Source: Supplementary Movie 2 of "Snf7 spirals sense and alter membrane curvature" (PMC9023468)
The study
The authors use high-speed atomic force microscopy (HS-AFM) to film purified budding yeast Snf7, the major ESCRT-III protein, which can polymerise on membranes. They use artificial lipid bilayers on flat, undulated or soft supports to test how Snf7 assemblies and membrane shape relate. No cells are present.

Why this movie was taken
It follows Snf7 (about 3 µM, added to the imaging solution) on a DOPC/DOPS (6:4) bilayer covering a rigid support with regular bumps (about 150 nm apart, about 35 nm high). HS-AFM maps surface height with a scanning tip; nothing is fluorescent, and the colours are computed. Panels, left to right: raw height (grey, brighter is higher); merge; support channel (green, smoothed topography, bright spots are the bumps); Snf7 channel (magenta, raw minus support, so it can hold scan streaks and leftover bump outlines). Printed clock 0 to 325 s, about 1 s per frame; the exact moment of Snf7 addition is not marked. Scale bar 100 nm.

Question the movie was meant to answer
When and where does Snf7 appear on the undulated membrane, what do its assemblies look like over time, and does their location depend on local height, slope or curvature?

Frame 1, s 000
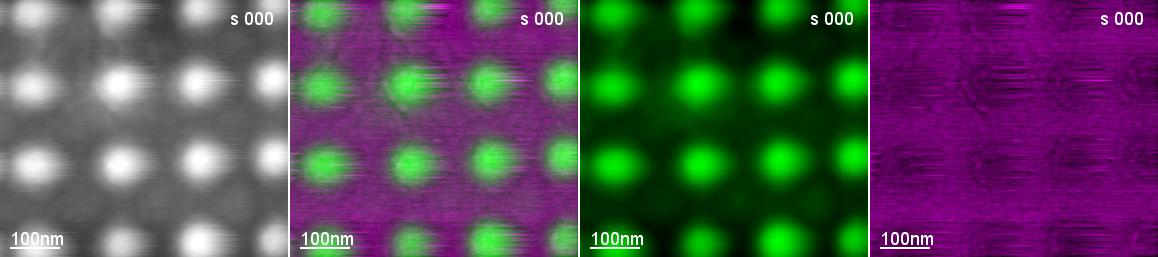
Snf7 is the main filament-forming subunit of ESCRT-III, which in cells works inside membrane necks, for example during vesicle budding into endosomes. Other work shows that in the cytosol Snf7 is held closed until upstream ESCRTs activate it. At micromolar concentrations, though, the purified protein can bind acidic lipids such as DOPS and polymerise by itself into curved filaments and spirals. With no Vps4 or ATP mentioned here, active disassembly is not expected.

The bilayer appears to follow its rigid support, giving Snf7 several geometries at one lipid composition: convex summits, sloping flanks, flatter valleys, and bump feet where the membrane bends concavely up the slope but convexly around the bump, forming a saddle. Because the support should resist deformation, the experiment asks mainly whether existing shape directs assembly.

At 0 s the membrane carries no recognisable Snf7 lattice or spirals; the regular bumps stand out in height, while the Snf7 channel is nearly featureless between them. One faint, thin arc skirts the foot of a bump. It could be an early filament, but a support irregularity or subtraction remnant is as plausible, so only growth or persistence can decide. Single monomers or sparse, mobile Snf7 would probably escape detection, so bound protein cannot be excluded.

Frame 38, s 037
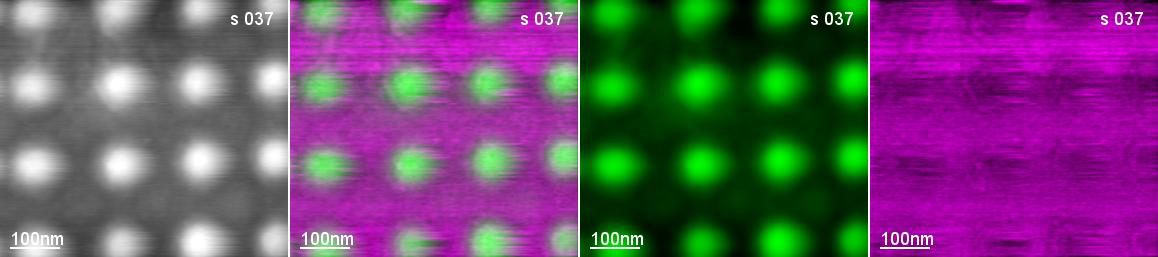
Snf7 has not yet built a recognisable assembly on this membrane: by 37 s no filament lengthens, and no spiral or lattice spreads through the valleys or up the flanks. The stronger Snf7 signal at 37 s is not a protein coat, because it runs in bands along the scan lines while the raw height of bumps and valleys stays essentially the same.

The faint arc at the bump foot keeps reappearing in about the same place without extending, and similar arcs skirt neighbouring bumps. Repeating with the support pattern, they are more likely contour remnants than growing Snf7, so persistence alone was too weak a test; short, stable filaments are not ruled out.

If Snf7 is already present, it may be in a nucleation phase, with monomers or small oligomers binding DOPS too briefly or sparsely to be resolved. Since the addition time is unmarked, this quiet period cannot be called a measured lag, and no preference for a curvature can be read yet.

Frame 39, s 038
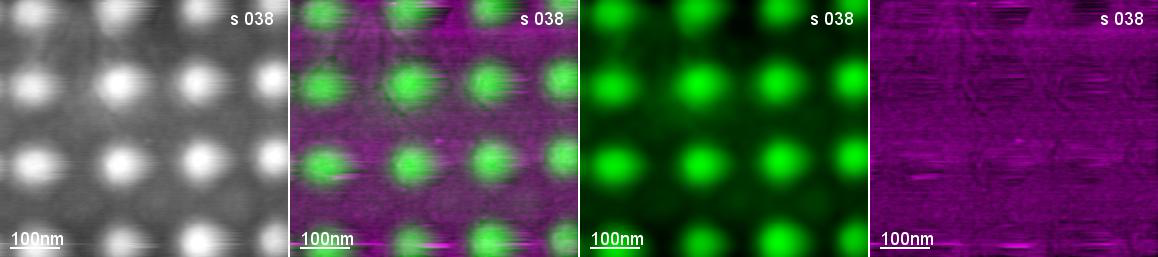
Snf7 still shows no resolvable assembly: no filament, spiral or lattice appears in the valleys or on the flanks in this second. The band of stronger Snf7 signal fades almost completely while the bumps and valleys keep their height. This supports the earlier reading that it was a scan offset, since a polymerised coat would be unlikely to vanish in a second without Vps4 and ATP.

The arcs at the bump feet are clearer now that the offset has gone, but they have not visibly grown. Many read as lines lower than their surroundings, whereas a Snf7 filament should add height to the bilayer, which further favours contour remnants. A small raised spot in a valley could be a briefly bound oligomer, but in a single frame it could equally be tip noise. If Snf7 is present, nucleation probably remains limiting, and no curvature preference can be read yet.

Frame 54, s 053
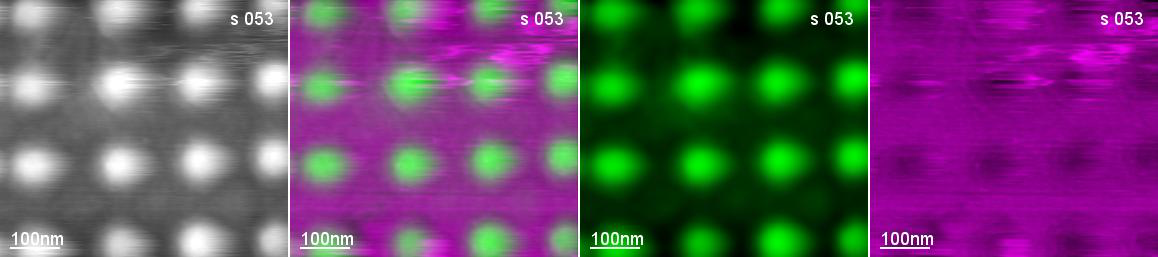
Material that is probably Snf7 is now reaching the membrane as filaments, but it is not yet held in place. The low membrane stays almost bare until about 46 s; by 49 s raised material covers nearly a tenth of it, first near the upper edge and in the lowest valley. There an oblique, jagged strand appears at 47 s and is about 150 nm long at 48 s. At 49 s it bends into a hairpin, and shorter pieces keep returning to the same corner until 52 s. One loosely held filament that swings or is pushed by the tip would explain this better than several separate landings.

At 52 s a thinner strand, roughly 300 nm long, crosses the valley between the upper rows. By 53 s a broad, ragged patch lies there instead and reaches neighbouring flanks. The strands slant across many scan lines, so an offset cannot produce them, and the fraying suggests protein moving while it is scanned. Lipid strands or unstable tip contact remain possible.

No spiral or lattice is resolved. The clearest material lies in valleys, but brief signals also cross bumps, so a curvature preference is premature.

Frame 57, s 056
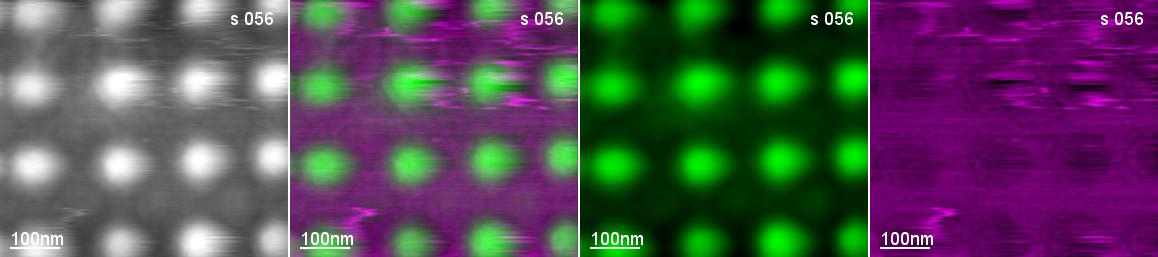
Snf7 now probably lies on the membrane as long, loosely held filaments that change path between scans, rather than growing in place. At 54 s a continuous, gently curved strand roughly 250 nm long runs from the foot of one bump diagonally across the lowest valley and along the flank of the next. By 55 s only a short, ragged piece is visible toward the left of that valley, still there, kinked, at 56 s. This is the area where a strand kept appearing from 47 to 52 s, so a filament anchored there may have swung out into view and back. A preformed filament that landed and mostly detached fits too. Either change is faster than Snf7 elongation is expected to be, and the tip may drive it. A lipid strand is less likely but possible.

The upper patch is equally mobile: it shifts onto a bump flank, leaves a short curved strand between two bumps at 55 s, then breaks into streaks. Weak DOPS contacts would explain this. No spiral forms, and material crosses valleys and flanks alike, so no stable curvature preference has emerged.

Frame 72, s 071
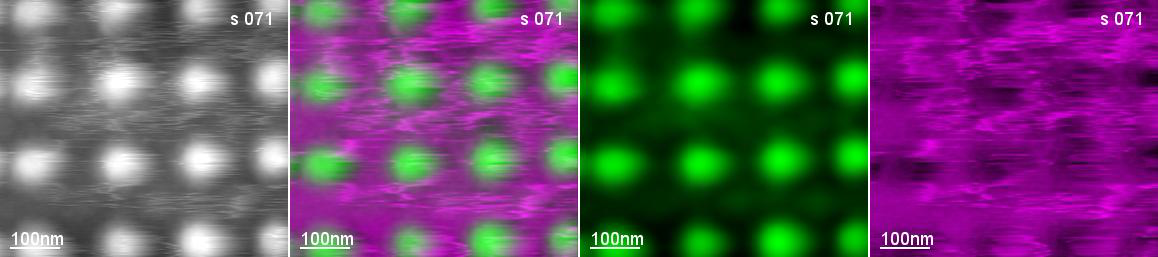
Snf7 is probably now accumulating faster than it leaves, turning isolated visits into a mobile, crowded layer. At 58 s much of the membrane is still smooth, with a patch near the upper edge and short strands lower down. By 61 s curved strands lie around a bump and in the valley below the upper rows, and at 64 s a bent strand crosses that valley. From 64 to 71 s ragged texture spreads through most valleys and onto flanks, while the lower-left area stays smoother. The texture also shows in raw height, so it is not just the overall Snf7-channel brightness, which dips at 66 s and recovers as an offset would.

This progressive build-up favours arriving protein over stray debris. The fraying suggests that filaments still slide or are pushed by the tip between scan lines; more neighbours might eventually hold them in place. No spiral or ordered lattice is resolved. Signal looks weaker over some bumps, but subtraction is least reliable there, so valley preference remains tentative.

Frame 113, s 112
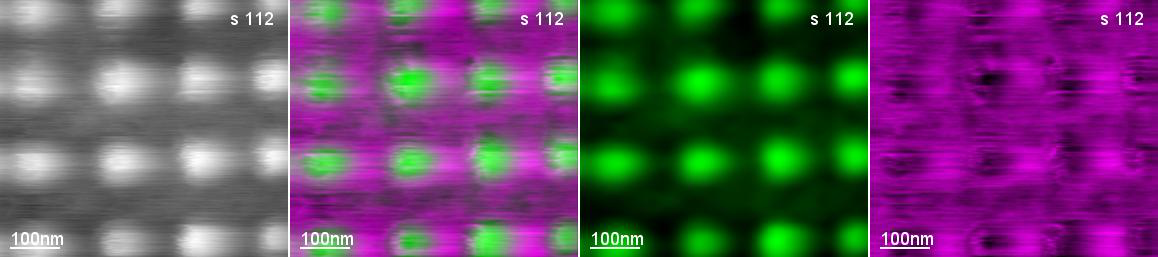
Snf7 finishes spreading through the valleys and then starts to organise there. By 78 s ragged, curved texture invades the lower-left membrane that was still smooth at 71 s, and by 85 s it fills most valleys and reaches the flanks. The share of low membrane with clearly raised material stops climbing near 75 to 80 s, so later change is mostly rearrangement. Around 70 to 80 s the fine pattern barely repeats between scans, as expected of sliding filaments; by 100 s it repeats much better.

The first recognisable ring appears in the middle valley toward the right, briefly near 84 s and again from about 98 s. By 109 s it has a second outline around it, as when a Snf7 filament winds outward from a central ring. A small ring follows in the lower valley from about 106 s. Crowding may help hold these early spirals while the rest keeps moving.

At 112 s the strong Snf7 signal between bumps in the same row is probably not new recruitment: the raw bumps are smeared along the scan direction, so poorer tip tracking would leave exactly this error. Coverage of the summits remains uncertain.

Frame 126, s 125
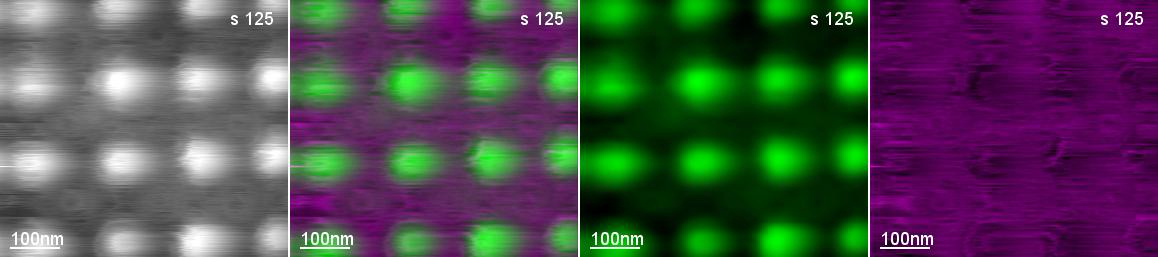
Snf7 now organises into small spirals that stay put in several valleys. From about 116 s rings sit between the lower rows and in the middle valley, and they recur at the same places through 125 s once a few seconds are averaged. The clearest, in the lower valley toward the left, has a central ring about 30 nm across and a second outline about 70 nm across. That puts neighbouring outlines 18 to 20 nm apart, close to the 17 nm reported between turns of Snf7 spirals on flat bilayers (PMC7260177), so these are probably successive turns. Filaments that slid freely earlier are therefore being held, probably by each other and by DOPS contacts.

The bright Snf7 signal between bumps in a row fades by 116 s and briefly returns at 121 s, supporting the earlier view that it was a tracking error. The nearly uniform dimming at 125 s is likewise probably an offset, not disassembly, because valley texture remains in raw height. Spirals are clearest in valleys, but scan streaks still hide the bumps, so summit exclusion is unproven.

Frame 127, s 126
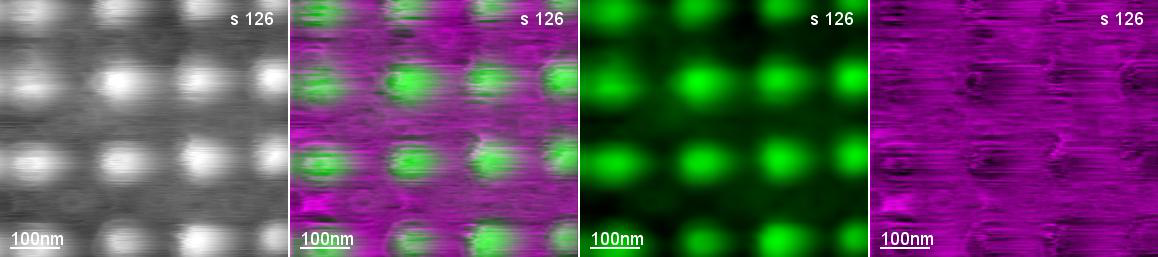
Snf7 probably did not change measurably in this second: the crowded valley layer stays in place, neither visibly gaining nor losing protein. The Snf7 signal rises almost everywhere at once, over bumps as well as valleys, while raw valley height shows no matching step. This supports reading the dimming at 125 s as an offset, since real binding should not coat every geometry equally within a second.

Faint rounded outlines remain in the lower valley in raw height, at the places where small nested rings had already settled, consistent with Snf7 spirals held by their neighbours. A single scan does not separate their turns, and none visibly grows. A brighter spot in that valley could be a briefly stacked or newly landed cluster, though one frame cannot separate it from tip noise. A short, bent ridge on one bump's flank was already there at 125 s and is only clearer now; it could be a filament lying along the slope or a contour remnant, so it does not establish curvature preference.

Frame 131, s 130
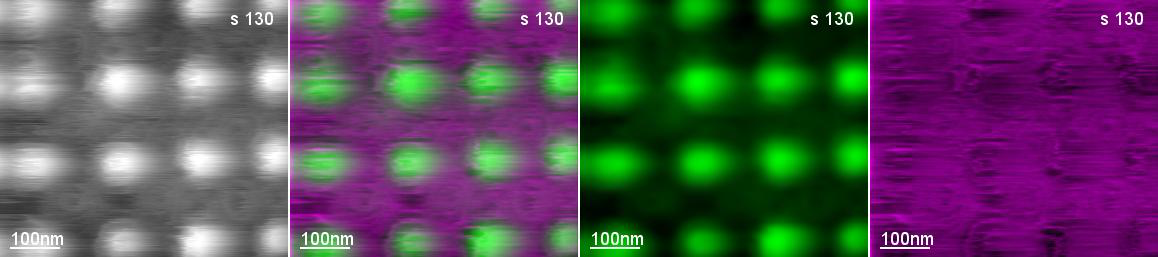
Snf7 probably holds its spirals in place over these seconds rather than adding much protein. In the lower valley, rounded outlines recur at the same spots between bumps, and several are visible in raw height at 130 s; taken together the scans again show a central ring about 30 nm across with a second turn around it. Freely sliding filaments or random scan noise should not keep returning as similar nested circles. Dense neighbours and DOPS contacts may be limiting their movement. None measurably widens within these few seconds, so growth is not shown.

The bright spot noted in that valley at 126 s is still there, though variable, until 128 s and gone by 129 s, so single-frame tip noise now looks less likely; a transient cluster or a subtraction remnant remains possible. The general dimming at 130 s is probably another offset, since the rings persist in raw height. Rings are clearest in valleys, but Snf7 on the summits remains unresolved.

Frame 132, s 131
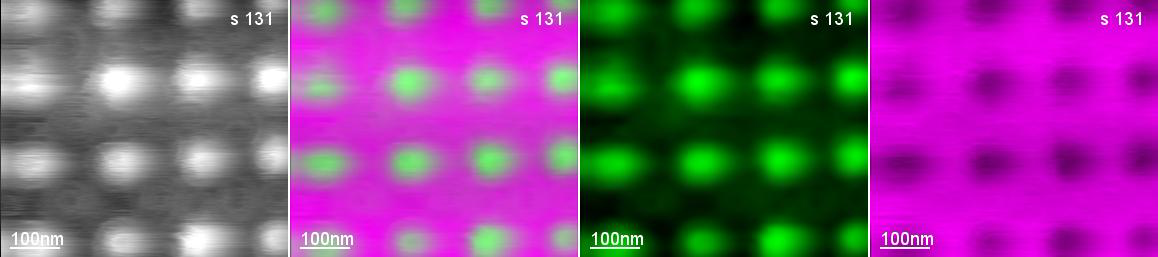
Snf7 probably did not redistribute in this second. The crowded layer and its small spirals stay in the valleys, where raw height at 131 s still shows faint ring-like outlines between the lower rows, at about the same spots as at 130 s. Their persistence again fits spirals held by neighbours and DOPS contacts, and none visibly widens.

The Snf7 channel now looks like an ideal valley coat with bare summits, but this is not evidence of exclusion. Its signal jumps everywhere between bumps and becomes smooth, losing even the fine texture that raw height retains, while the dark areas copy whole bumps. A subtraction or scaling mismatch explains this better than protein flooding the valleys and leaving every summit within a second, especially without Vps4 and ATP. Snf7's presence on summits therefore remains unresolved, and the valley preference rests on the rings in raw height.

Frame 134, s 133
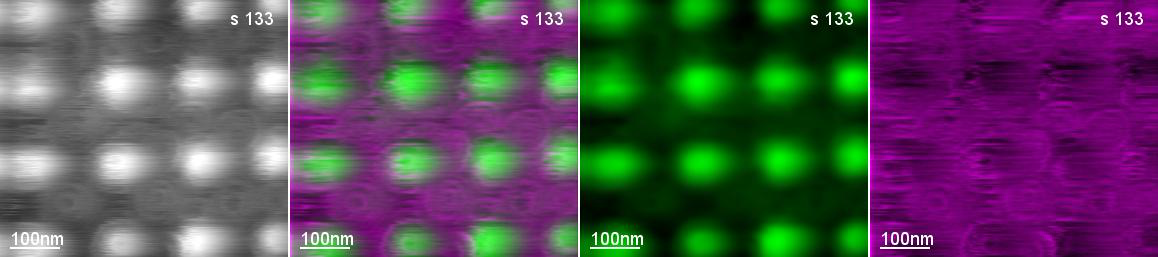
Snf7 most likely keeps the same crowded valley layer over these two seconds, and its spirals show more clearly. In the lower valley at 133 s, at least two of the rounded assemblies have a small inner circle, roughly 30 nm across, inside a fainter outline of 65 to 70 nm. Both parts appear in raw height as well as in the Snf7 channel, at the spots occupied earlier. The step of about 18 nm between the outlines is what adjacent turns of a Snf7 spiral would give, so a filament wound around a central ring is the simplest reading, with neighbours limiting its outward spread. Clearer imaging rather than new growth may explain the sharper view.

The apparent valley flood with bare summits persists at 132 s and disappears at 133 s without a matching raw-height change, which supports the mismatch reading. Curved lines also skirt some bump feet, and a raised strand now stands on one flank. Snf7 filaments could be bending around the saddle there, but contour remnants remain plausible, and summit coverage is still unresolved.

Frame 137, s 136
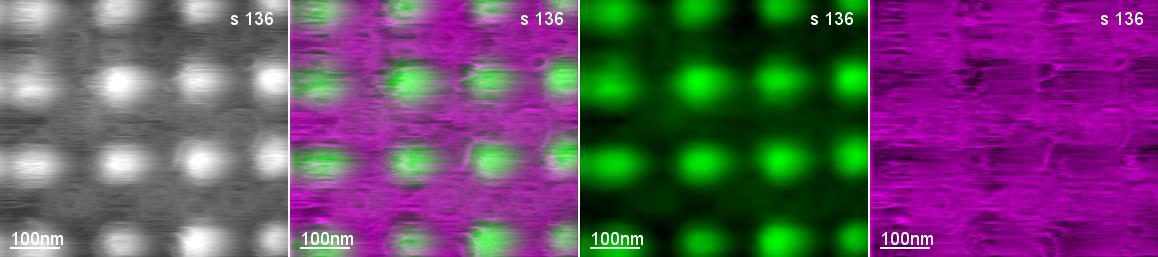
Snf7 keeps its crowded valley layer, and spirals are now recognisable in more than one valley, so the organisation is not confined to the lower one. Between the two middle rows, toward the right edge, a rounded outline roughly 70 to 80 nm across recurs at 133, 135 and 136 s in nearly the same place, with a smaller ring inside it. A Snf7 spiral held by its neighbours would fit; it does not measurably widen over these seconds. The nested outlines in the lower valley blur at 134 s and partly return, so tracking rather than disassembly explains their loss.

On the flank of one bump, a raised, bent strand becomes sharp at 136 s and also shows in raw height. It is present at 133 and 135 s, so it did not just land, and no such ridge lay there before Snf7 arrived. That favours a filament following the slope over a contour remnant, although a similar line on the same side of the bump above keeps a scan-edge effect possible. The Snf7 channel's overall brightening by 136 s is probably another offset.

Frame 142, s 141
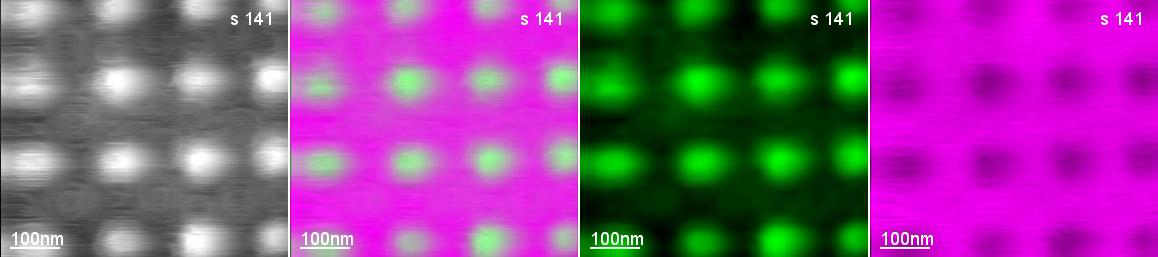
Snf7 mostly holds its position over these five seconds, and its rounded assemblies can now be made out in several valleys. At 141 s raw height shows faint rings in the lower valley, between the middle rows and toward the upper left. Neighbour and DOPS contacts probably keep them in place, and none measurably widens.

A small ring, roughly 35 to 40 nm across, sits beside a bump near the right edge at 136, 137 and again at 140 s. The membrane carried no such ring there before Snf7, which argues against a contour remnant, so Snf7 can probably close into rings near a bump foot as well as in open valleys. The bent flank strand persists but weakens, without lengthening. A bright spot at its upper end at 139 s is gone by 140 s, as a briefly landed cluster or tip noise would be.

The smooth valley flood with dark summits at 141 s repeats the mismatch of 131 to 132 s without a raw-height step, so it shows neither recruitment nor summit exclusion.

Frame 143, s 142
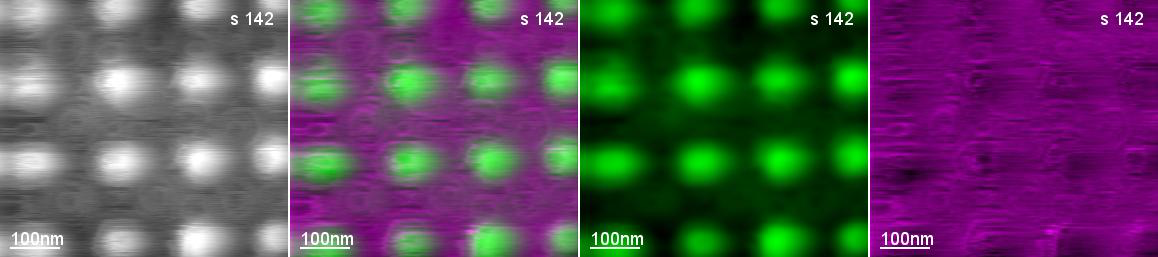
Snf7 probably neither gained nor lost measurable protein in this second: its crowded layer and spirals remain in the valleys. Raw height keeps faint rings between the lower rows and between the middle rows at about the same spots as at 141 s. In the middle valley, toward the left, a rounded outline roughly 50 to 70 nm across also reappears in the Snf7 channel once the smooth signal lifts. Its presence before and after fits a Snf7 spiral held by DOPS contacts and neighbours; one scan is too noisy to separate its turns, and it does not measurably widen.

The apparent valley flood vanishes without a matching drop in raw height, again supporting a subtraction or scaling mismatch rather than mass detachment. The dark summits largely disappear with it, so they were not evidence that Snf7 avoids convex membrane. Small dark spots left on some bumps are probably subtraction remnants, and summit coverage remains unresolved.

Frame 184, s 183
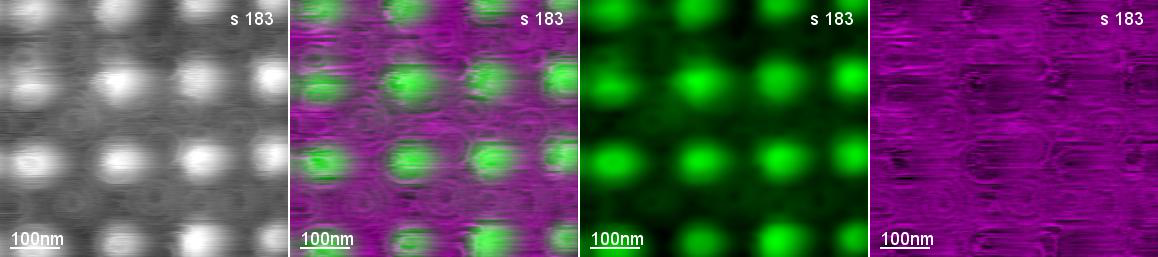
Snf7 now consolidates into multi-turn spirals in the valleys and also begins to bend around the bumps. Through this interval the lower-valley spiral toward the left keeps its centre within a few nanometres and shows a central ring about 35 nm across with further turns near 70 and 95 nm. Spirals in the middle and upper valleys are similarly nested. The outermost turn becomes visible only now, which may be growth at the edge or simply steadier imaging.

The raised flank strand seen from 133 s changes shape: by about 150 to 160 s it has curved into a loop roughly 75 nm across that spans the saddle between two bumps of the third row, and it is still there at 183 s. Nothing like it existed on the bare membrane, so a Snf7 filament following the saddle is now the best reading.

One bump shows a hollow, ring-like top, strongest at about 165 to 183 s, with a rim about 35 nm across standing roughly 2 nm above its centre. That summit was flat before Snf7, so a Snf7 ring on it is plausible, although uneven tip tracking could imitate it. The overall signal swings are again offsets.

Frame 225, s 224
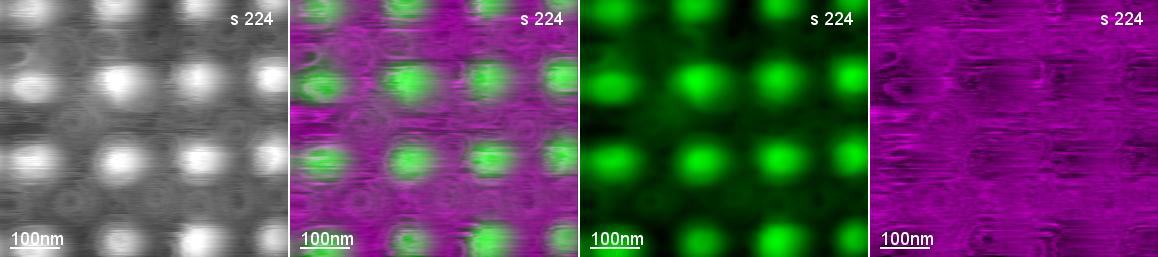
Snf7 keeps its spirals in the valleys, and their turns can now be counted. The lower-valley spiral toward the left shows three rings, about 35, 70 and 100 nm across, so the turns are 16 to 18 nm apart, as reported for Snf7 on flat bilayers (PMC7260177). In the middle valley toward the left, another keeps its centre, with a core and arcs out to 80 to 90 nm. Neither clearly widens over these 41 s.

By 224 s raw height also shows rounded assemblies in the upper and lower valleys, several in pockets between four bumps. Snf7 may pack there because the membrane is flatter, with neighbours and steep flanks limiting spread.

Snf7 also appears to encircle bumps. Around one bump in the third row an arc about 50 nm from the centre strengthens to several times anything seen there before Snf7, and it can be followed over the side facing the scan and along both edges. Its stability and the bare-membrane comparison favour filaments wrapped around the flank over tracking errors, although the trailing side is smeared. The loop spanning the neighbouring saddle persists. The squared loop at 217 s and the flank loop at 224 s on other bumps are less certain.

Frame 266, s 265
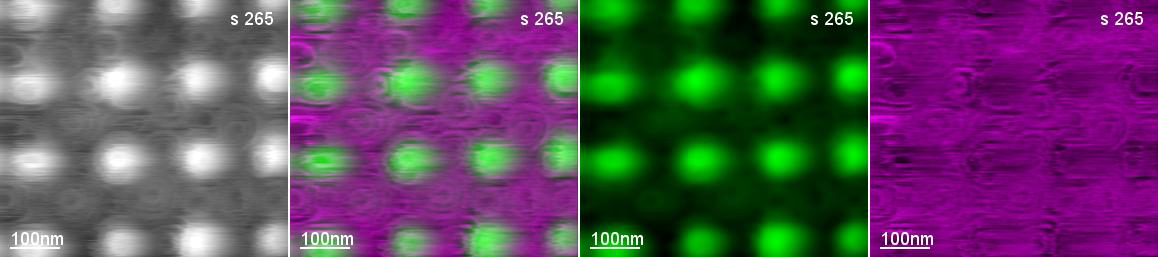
Snf7 is held in some places but still rearranges in others. The lower-valley spiral toward the left stays within a few nanometres, and the middle-valley spirals at left and right keep their cores and outer turns, the right one about 80 nm across. Near the foot of a second-row bump, however, a spiral slides about 20 nm between roughly 242 and 252 s and ends rounder, with two turns about 30 and 65 nm across. Its filament has probably slipped along the slope into a less distorted site; tip pushing could contribute.

At another second-row bump, a small ring on the shoulder, present for over a minute, fades by about 236 s. A new ring forms at the bump foot beside it from about 241 to 251 s and settles at roughly 40 nm across. The same filament may have moved down the flank, or one assembly may have detached and another curled up in the space.

Arcs around the third-row bump and the loop over its saddle persist, supporting encirclement, although the flank loop of 224 s on another bump weakens. Without Vps4 and ATP, these changes are more likely sliding and re-curling than active disassembly. Faint rings leak into the support channel, so subtraction removes part of the Snf7 signal.

